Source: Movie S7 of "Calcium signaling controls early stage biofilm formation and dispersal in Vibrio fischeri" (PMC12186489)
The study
The authors use time-lapse microscopy to follow how the squid symbiont Vibrio fischeri attaches to glass, forms biofilms and leaves them, and test environmental and genetic factors that might affect this.

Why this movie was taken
It tests a change in free calcium partway through an experiment. All three panels show wild-type strain ES114 in tTBS medium with 10 mM added calcium, at 25°C. Left (ES114): nothing added. Middle (ES114 VC): vehicle control, 100 µL of salt water (340 mM NaCl). Right (ES114 EGTA): 100 µL of the same salt water with the calcium chelator EGTA, 10 mM final in the well. Additions were made by hand just after the 3 h time point. Images are differential interference contrast (40x air objective), with no fluorescent marker; grey relief shows the cells. One frame every 5 min for 10 h; imaging began 45 min after the wells were washed and refilled. No clock or scale bar is visible in the frames seen; the matching figure panels are 46 µm wide, but it is unsure whether the movie uses the same crop.

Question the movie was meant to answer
What, if anything, happens to the bacteria on the glass when free calcium is chelated partway through, compared with vehicle or no addition?

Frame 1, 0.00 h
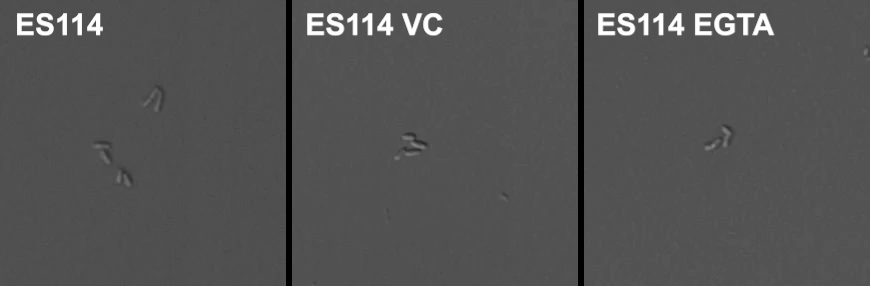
Here, Vibrio fischeri is starting a biofilm on glass, and the experiment asks whether its hold depends on free calcium. A swimming rod must be caught by surface adhesins, then grow and divide in place, so that daughters retained on the glass build a microcolony. In earlier work on this species, calcium promoted biofilm through Syp polysaccharide and cellulose, partly by raising cyclic di-GMP through the sensor CasA. Large Lap-type adhesins also contribute to attachment; such proteins often need calcium to fold, yet the LapG protease that releases them in other bacteria needs it too. EGTA could therefore loosen cells or lock them down. The vehicle control covers the mechanical disturbance and added salt of pipetting.

For now all three wells are equivalent, with 10 mM calcium added and nothing yet chelated. The population is at the founder stage: about six rods in the untreated field, in pairs, and three or so clustered in each of the others, with mostly bare glass around them. Several rods sit end to end or in a V, probably sisters from recent divisions that stayed attached, although chance landing side by side is possible. No multilayered biofilm or visible matrix exists yet, and a single frame cannot show how firmly these cells are held.

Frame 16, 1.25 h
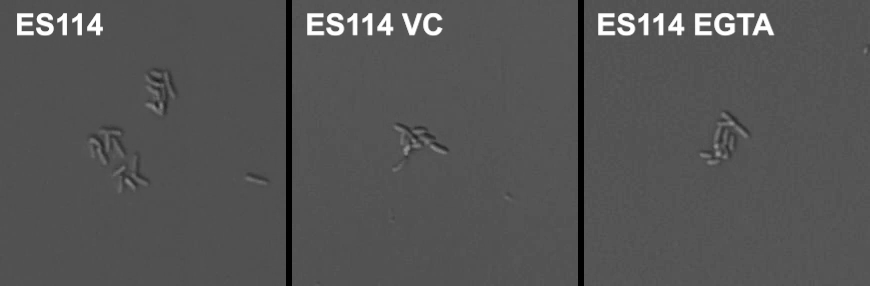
All three wells are now turning founders into microcolonies by growth in place, the baseline the calcium test needs, since no EGTA has been added yet. In the untreated well, rods lengthen and divide, so each pair becomes about four cells by 0.42 h and roughly six to eight by 1.25 h. That suggests a doubling time near 40 to 50 minutes; the vehicle and EGTA-designated clusters grow similarly, from three or four rods to about eight.

Most daughters stay beside their sisters, which strengthens the earlier reading of the V-shaped pairs as recent divisions. They also swing, fold alongside one another and rearrange between frames, so they are retained without being rigidly fixed. Elongating neighbours probably push them while adhesins, perhaps at one pole, hold them; early matrix could also link them, but none is visible. A lone rod appears on bare glass by 1.00 h in the untreated well and remains, probably a swimmer that attached, so recruitment adds a little to growth.

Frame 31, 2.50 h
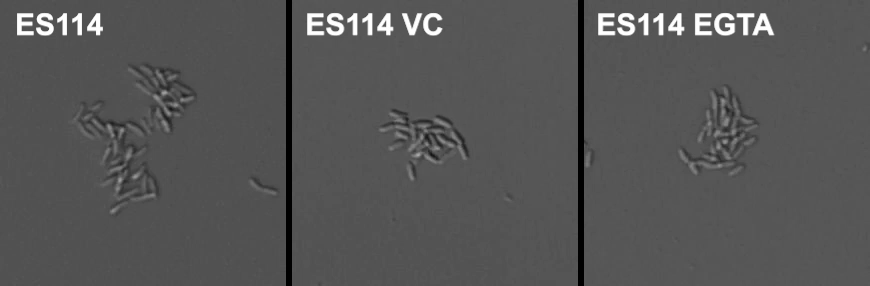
All three wells are still in the pre-EGTA baseline, and growth with retention is now turning the small clusters into true microcolonies. Over 75 minutes the vehicle and EGTA-designated clusters go from about eight rods to twenty or more, and the untreated colonies expand similarly, so doubling takes roughly 50 minutes, near the earlier estimate. The three untreated colonies spread at their edges until they meet by about 2.3–2.5 h, merging descendants of separate founders into one loose patch.

The rods stay mostly in a splayed single layer, with gaps, so adhesion to glass probably still dominates over cell-to-cell packing. Yet crowding already lifts a few cells: single bright, rounded profiles, probably rods tipped on end or overlapping, appear inside the vehicle and EGTA-designated clusters by about 1.75 h and in one untreated colony by about 2.0 h.

Retention is incomplete: the lone rod divides by 1.50 h, and three or so cells seem present at 2.08 h, yet only about two remain at 2.50 h, so a daughter probably left even with calcium plentiful.

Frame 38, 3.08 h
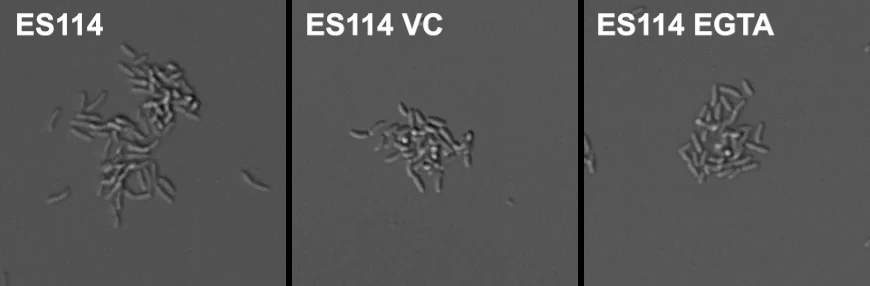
Through 3.08 h all three microcolonies keep growing, and their crowded interiors are increasingly leaving the single layer. The vehicle and EGTA-designated clusters go from about twenty rods to thirty or more. From 2.83 h in the vehicle well, and by 3.00 h in the EGTA well, clusters of short, bright, rounded profiles fill the middle, where earlier there were only one or two; growth is probably pushing more rods on end or over one another.

Exchange with the fluid continues with calcium plentiful: in the untreated well one of the two outlying sisters is gone by 2.83 h, while two new rods are on the glass and stay. Blurred rods projecting from the vehicle cluster at 2.67–2.83 h have gone from that edge by 2.92 h, suggesting loosely held cells.

The 3.08 h frame is probably the last before addition: illumination in all three wells is still as steady as before, and the EGTA-designated colony has gained cells rather than lost any. I therefore read this frame as the end of the baseline, and the edge shifts in the vehicle cluster as ordinary rearrangement.

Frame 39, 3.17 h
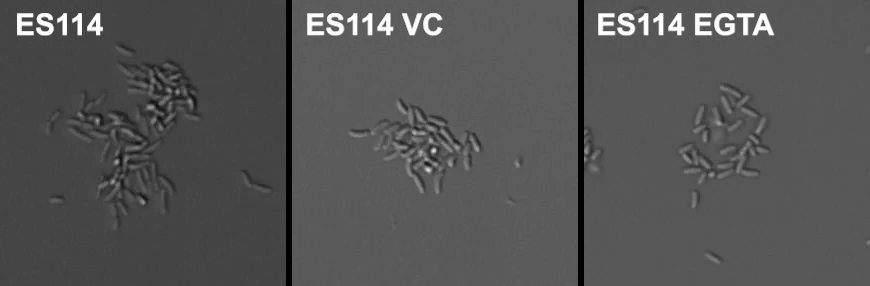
The EGTA-treated colony is starting to come apart, most visibly where its cells were crowded. This is probably the first frame after addition, because illumination, steady until 3.08 h, steps abruptly in all three wells here, as handling the plate would do. The bright, tipped or overlapping rods in the middle have largely gone, leaving a gap with one blurred rod, perhaps lifting off. The remaining rods, down from the high thirties to just under thirty, lie flatter and more separated in a broken ring, and two rods now sit on bare glass nearby, either displaced colony members or new arrivals.

The vehicle colony keeps its packed, bright centre, and the untreated colonies gain more upright or overlapping cells, so pipetting, salt or ordinary exchange explains this poorly. Losing calcium probably weakens adhesin or matrix links, freeing cells held mainly by neighbours before those lying along the glass; in other bacteria, the long RTX adhesins need bound calcium to stay extended (PMC7493085). A regulated release that needs new gene expression seems less likely this quickly. One frame cannot yet show whether the loss continues.

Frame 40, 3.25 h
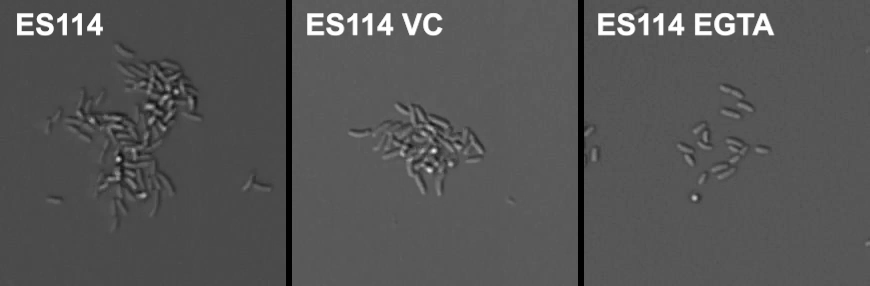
The EGTA-treated colony keeps losing cells, so the earlier thinning was not a one-off rearrangement. In five minutes it falls from just under thirty rods to about eighteen, scattered singly or in small groups, so more than half of the pre-addition colony has gone within two frames. The blurred central rod has gone, as has one of the two rods on bare glass, and the neighbouring cluster at the field's edge also looks thinner.

Rods lying flat on the glass are now leaving too. Calcium loss therefore probably weakens cell-to-glass adhesion itself, beyond freeing the crowded cells suggested earlier. The other outlying rod appears as a bright round spot in the same place, probably tipped on end and held by one pole, perhaps a step before release. Swimming could help pull such cells away, but no flagella are visible.

The vehicle colony stays packed, losing only one nearby outlier, and the untreated colony holds together with upright cells in its interior. Ordinary exchange and pipetting therefore remain poor explanations. Adhesin unfolding, weakened matrix links and active release all remain possible.

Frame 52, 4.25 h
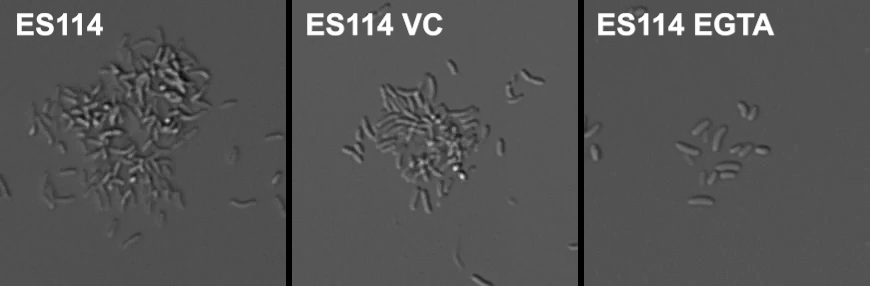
The EGTA-treated cells have moved from rapid release to a small, mostly stable remnant. Loss slows from about 3.4 h, and some fourteen rods then hold nearly the same places through 4.25 h. Chelation therefore does not free every cell: a minority probably keep a calcium-independent or slowly lost attachment. The round outlier was lying flat by 3.42 h and stays, so tipping was reversible.

The survivors are not all healthy. Three short rods suddenly turn pale while keeping their places, one by 3.58 h and two by 4.00–4.08 h. Such a drop in optical density within one frame suggests lysis or a leaky envelope, which chelation could favour by weakening the outer membrane. Others are alive but slow: one rod lengthens only about a quarter in 50 minutes, when rods before addition roughly doubled. One divides by about 4.0 h and both daughters stay, so low calcium does not always release new cells. A rod that appears beside the upper pair at 4.08 h lies in the centre by 4.17 h; it matches a rod missing from the middle group, which probably swung or reattached.

Both controls keep growing and recruit new cells onto nearby glass. At 4.25 h gaps open inside both colonies and more rods lie around them, perhaps ordinary rearrangement or early loosening without chelation; this frame cannot decide.

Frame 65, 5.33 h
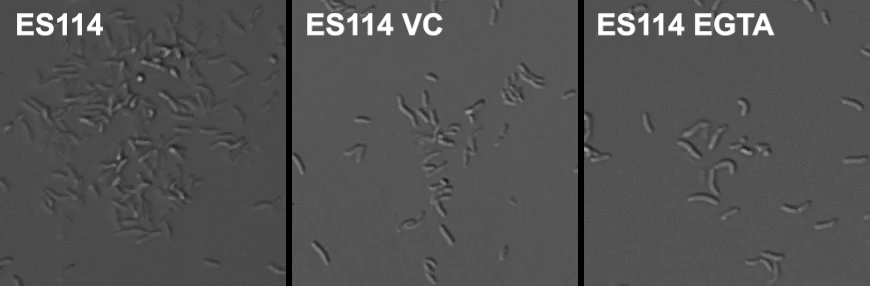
Both calcium-replete controls now begin to disperse on their own, about two hours after the EGTA well did, and they do so abruptly. Both colonies stay crowded to about 5.1 h, so the gaps at 4.25 h were not yet dispersal. The vehicle colony then sheds over half its rods between 5.08 and 5.25 h, leaving a sparse strand. The untreated colony is still crowded at 5.25 h and has opened bare glass within it by 5.33 h, although softer focus hampers counting.

So sudden a loss, without chelation, points to a shared regulated program, perhaps cued by local nutrient or oxygen depletion. In companion movies of this study, strains lacking the LapG protease or all three autoinducers still disperse within minutes at about 5.3–5.5 h, so neither LapG cleavage of an adhesin nor quorum sensing seems required. The satellite cluster beside the vehicle colony persists, so a well-wide cue does not release all cells equally.

In the EGTA well, the core keeps about a dozen rods, the pale ones included, and several grow longer and curved. Long, thin cells appear beside the upper pair at 4.58 h, too suddenly for daughters, and are gone by 5.00 h, so they were probably visitors. One member of that pair has left by 5.33 h. Other new rods land nearby, and one group stays from 5.00 h, so low calcium does not abolish attachment.

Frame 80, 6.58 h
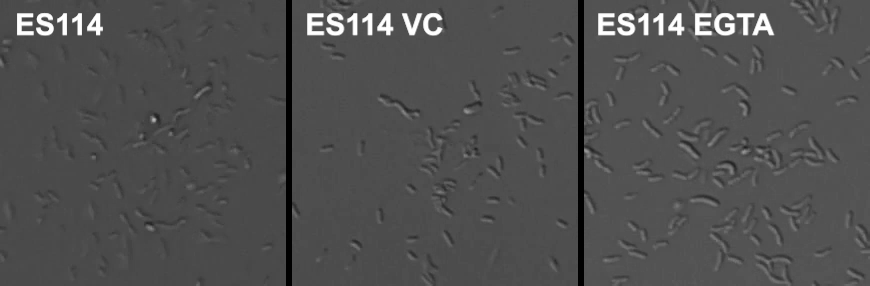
The untreated colony completes its dispersal without chelation, about as suddenly as the vehicle colony did: its crowded interior is mostly empty by 5.42 h and only scattered rods remain by 5.75 h, though soft focus makes counts uncertain. In the vehicle well, dispersal is a net balance of loss and capture. Rods refill the strand by 5.75 h, a tight stack of cells persists around 6.00–6.33 h, then it loosens while singles come and go nearby. Many control rods now look shorter, consistent with slowing growth and nutrient depletion, a plausible dispersal cue.

The EGTA well reverses its trend. Its surviving core barely moves through 6.17 h, then rods settle across the bare glass, sparsely by 6.33 h and abundantly by 6.58 h, at least doubling the population. That is too fast and too widespread for division in place, so swimmers are probably attaching. In the study's companion movie without added calcium, single rods also settle widely on bare glass, which supports a first contact that does not need abundant calcium. Acidification weakening EGTA's grip on calcium, or growth of the swimming population, could also contribute. The untreated well gains settlers over the same minutes, though fewer, so low calcium may not be the only reason; a long wavy chain also settles there by 6.42 h.

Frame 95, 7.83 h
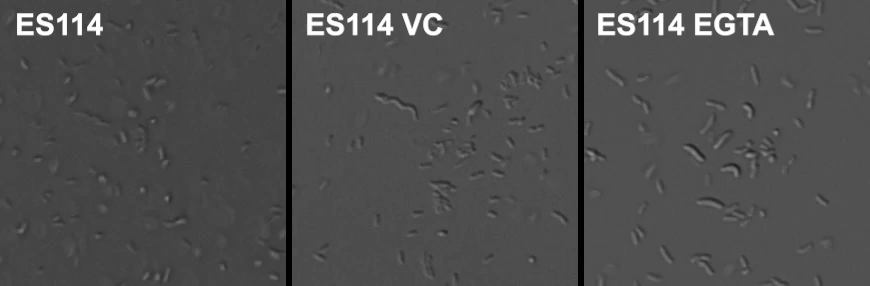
The EGTA well's large wave of settling proves transient: the newcomers leave suddenly, most of them between 6.67 and 6.75 h, dropping the field from many dozens of rods to about twenty, while the older core stays, including its curved cells. The earlier "reversal" was therefore a brief surge of weak attachment, which argues against acidification having restored durable, calcium-dependent adhesion. Swimmers probably touched down reversibly without locking on. Leaving almost together resembles the controls' earlier dispersal, so a shared cue is plausible; the untreated well also gains and then loses settlers between 6.3 and 6.9 h, while the vehicle well does not, and fluid disturbance cannot be excluded. Afterwards singles come and go, with a modest rise by 7.83 h.

The vehicle well has passed its fast dispersal phase. Its central stack tightens by 7.42 h and then holds, and the satellite cluster and a wavy chain also persist, so a subset stays anchored while single rods turn over around it. The untreated well remains a scattered, changing population, without rebuilding a packed colony.

Short rods now dominate both controls, and the EGTA newcomers look shorter too, consistent with division outpacing elongation as nutrients run down. The thicker EGTA core cells remain distinct, but the long rod below the group has stopped growing and is slightly shorter than at 6.1 h, so these survivors may be arrested or dying rather than thriving.

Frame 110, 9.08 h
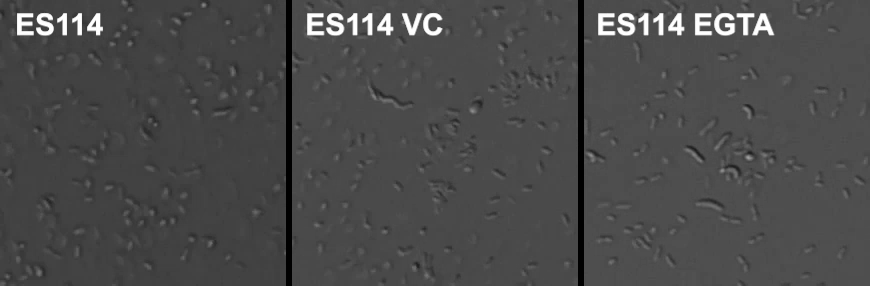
All three wells are now in a late regime where mostly short rods turn over around a few durable survivors, and no packed colony is rebuilt. In the untreated well, sparse cells at 8.00–8.25 h become a crowded but loose scatter by 9.08 h. They change places between frames and many are blurred, so dense swimmers are probably touching down briefly.

The vehicle well's wavy chain looks double by 8.25 h, throws a long strand across the glass at 8.67 h, and is short again by 8.83 h. Growth cannot add that length in ten minutes, so it is more likely a filament or unseparated chain, anchored at one end, whose free part usually hangs in the fluid; a passing filament is possible. The anchored stack lasts, though it looks smaller by 9.08 h.

In the EGTA well, the thick, curved core cells barely move while surrounding rods come and go and become shorter. Division outpacing elongation as nutrients fall, now shared by all wells, fits better than a calcium effect.

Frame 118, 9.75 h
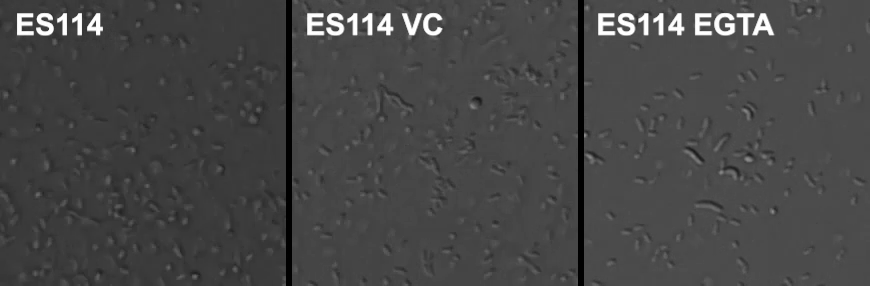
All three wells stay in the late turnover regime, and none rebuilds a packed colony. In the untreated well, nearly every cell changes place between frames and many are blurred, so a dense swimming population is probably touching the glass without locking on. The small group at one edge at 9.75 h is new and may not last.

The vehicle well's anchored stack stays compact through 9.50 h, then loosens by 9.67–9.75 h, so even that durable subset can slowly let go. The wavy chain alternates between one arm and a V while its base stays put, which supports a tethered filament over a passing one. A nearby tilted cell now looks round and persists, either a rod on end or a rounding, possibly dying cell.

Under EGTA, the thick core cells hold their places while short rods exchange around them. One curved cell gains a close, curved partner between 9.42 and 9.50 h. The partner appears whole within one frame while the older cell keeps its full length, so it probably arrived rather than being born there. The core cells that can be measured alone have not lengthened since about 7 h, so the remnant is firmly held without calcium but may be arrested or dead rather than a healthy, calcium-insensitive population.

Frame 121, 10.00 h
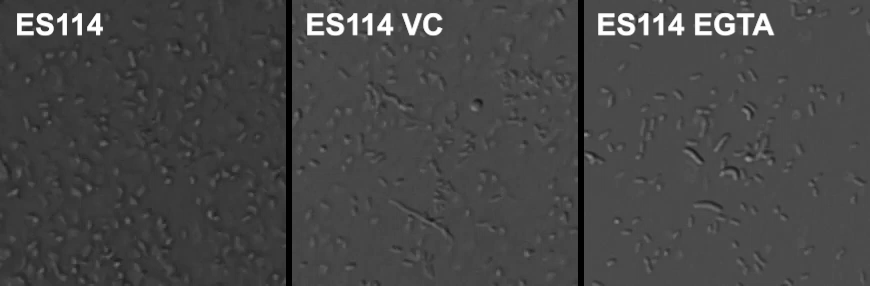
All three wells end in the same exchange between glass and fluid, with no sign of a second biofilm cycle. In the untreated well, cells near the glass become more numerous to the end, but the edge group seen at 9.75 h is gone five minutes later, and a knot of longer rods at 9.92 h is gone by 10.00 h, so a growing swimming population probably still meets the glass without locking on.

In the vehicle well, the loosened stack gains a curved trail of cells at 9.83 h, then thins again, so it is exchanging cells as well as letting go. A long strand appears near its lower end at 9.92 h and lies at a different angle by 10.00 h. That is too fast for growth; a filament or unseparated chain has probably snagged there or swung down from a tether.

Under EGTA, the thick and curved core cells still hold their places while a few short rods gather beside them. Their attachment has thus outlasted nearly seven hours of chelation, whereas most of the colony left within about ten minutes. These cells show no recent growth, so a bond that simply persists on arrested or dead cells is as likely as active calcium-independent adhesion. The molecule holding them remains unknown.

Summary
Vibrio fischeri builds a biofilm on glass by keeping its daughters. Founder rods grew and divided in place, doubling roughly every 50 minutes, and by 3 h each well held a crowded microcolony with some cells tipped or overlapping. Swimmers joined and left throughout, so colony size reflected growth plus capture minus loss. The EGTA-treated colony was intact at 3.08 h, probably just before addition, opened in its crowded centre by 3.17 h, fell from the high thirties to about eighteen rods by 3.25 h and settled at about fourteen from 3.4 h; three of these soon turned pale in place, probably lysing. Both controls kept growing to about 5 h, then dispersed abruptly without chelation, each losing over half its cover within about ten minutes, between 5.08 and 5.42 h, perhaps cued by depletion. Afterwards all wells exchanged mostly short rods between glass and fluid, and none rebuilt a packed colony. A satellite cluster and a stack persisted for hours in the vehicle well, as did a core under EGTA, so cells differ in how firmly they attach.

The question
Chelating free calcium made more than half of the attached bacteria leave within about ten minutes, roughly two hours before the controls dispersed. The movie shows this clearly for these fields: compare 3.08, 3.17 and 3.25 h, then 4.25 h, when a small EGTA-treated remnant is left while the vehicle and untreated colonies are larger than before. The vehicle control makes pipetting and added salt poor explanations. The answer is partial on mechanism: adhesin unfolding, weakened matrix and active release all remain possible. In companion movies of this study, a strain lacking Syp polysaccharide, cellulose and LapV still builds early microcolonies and then disperses, so an unidentified calcium-dependent link is likely. EGTA also binds other metals and may damage envelopes, so adding calcium back is needed. One field per condition shows no replication. Calcium loss did not free every cell or prevent later attachment, and one surviving rod divided and kept both daughters.

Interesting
First, several thick or curved cells kept their places under EGTA to 10 h. Those that could be measured grew until about 6 h at most and then stopped, and pale, probably lysed rods also stayed attached. The cells may use a calcium-independent adhesin, or be arrested or dead cells whose bonds persist. I am confident they persist, not why. Adhesin mutants, with membrane and viability dyes, would test this.

Second, rods settled widely under EGTA by 6.58 h, and most left between 6.67 and 6.75 h. Single rods also settle widely in the companion movie without added calcium, so initial touchdown may need little calcium while firm holding needs more. The near-synchronous departure resembles the controls' dispersal, but a smaller rise and fall in the untreated well means fluid disturbance remains possible. Replicate wells, flagellar mutants and pH or free-calcium measurements would help.

Third, the vehicle well's wavy chain kept its base while its apparent length and shape changed within minutes, and a long strand appeared lower down by 9.92 h; the untreated well also held a wavy chain from about 6.4 h. They may be tethered filaments or unseparated chains that catch other cells. I am moderately sure of tethering and unsure of function. Membrane and DNA dyes with faster, three-dimensional imaging would separate these possibilities.

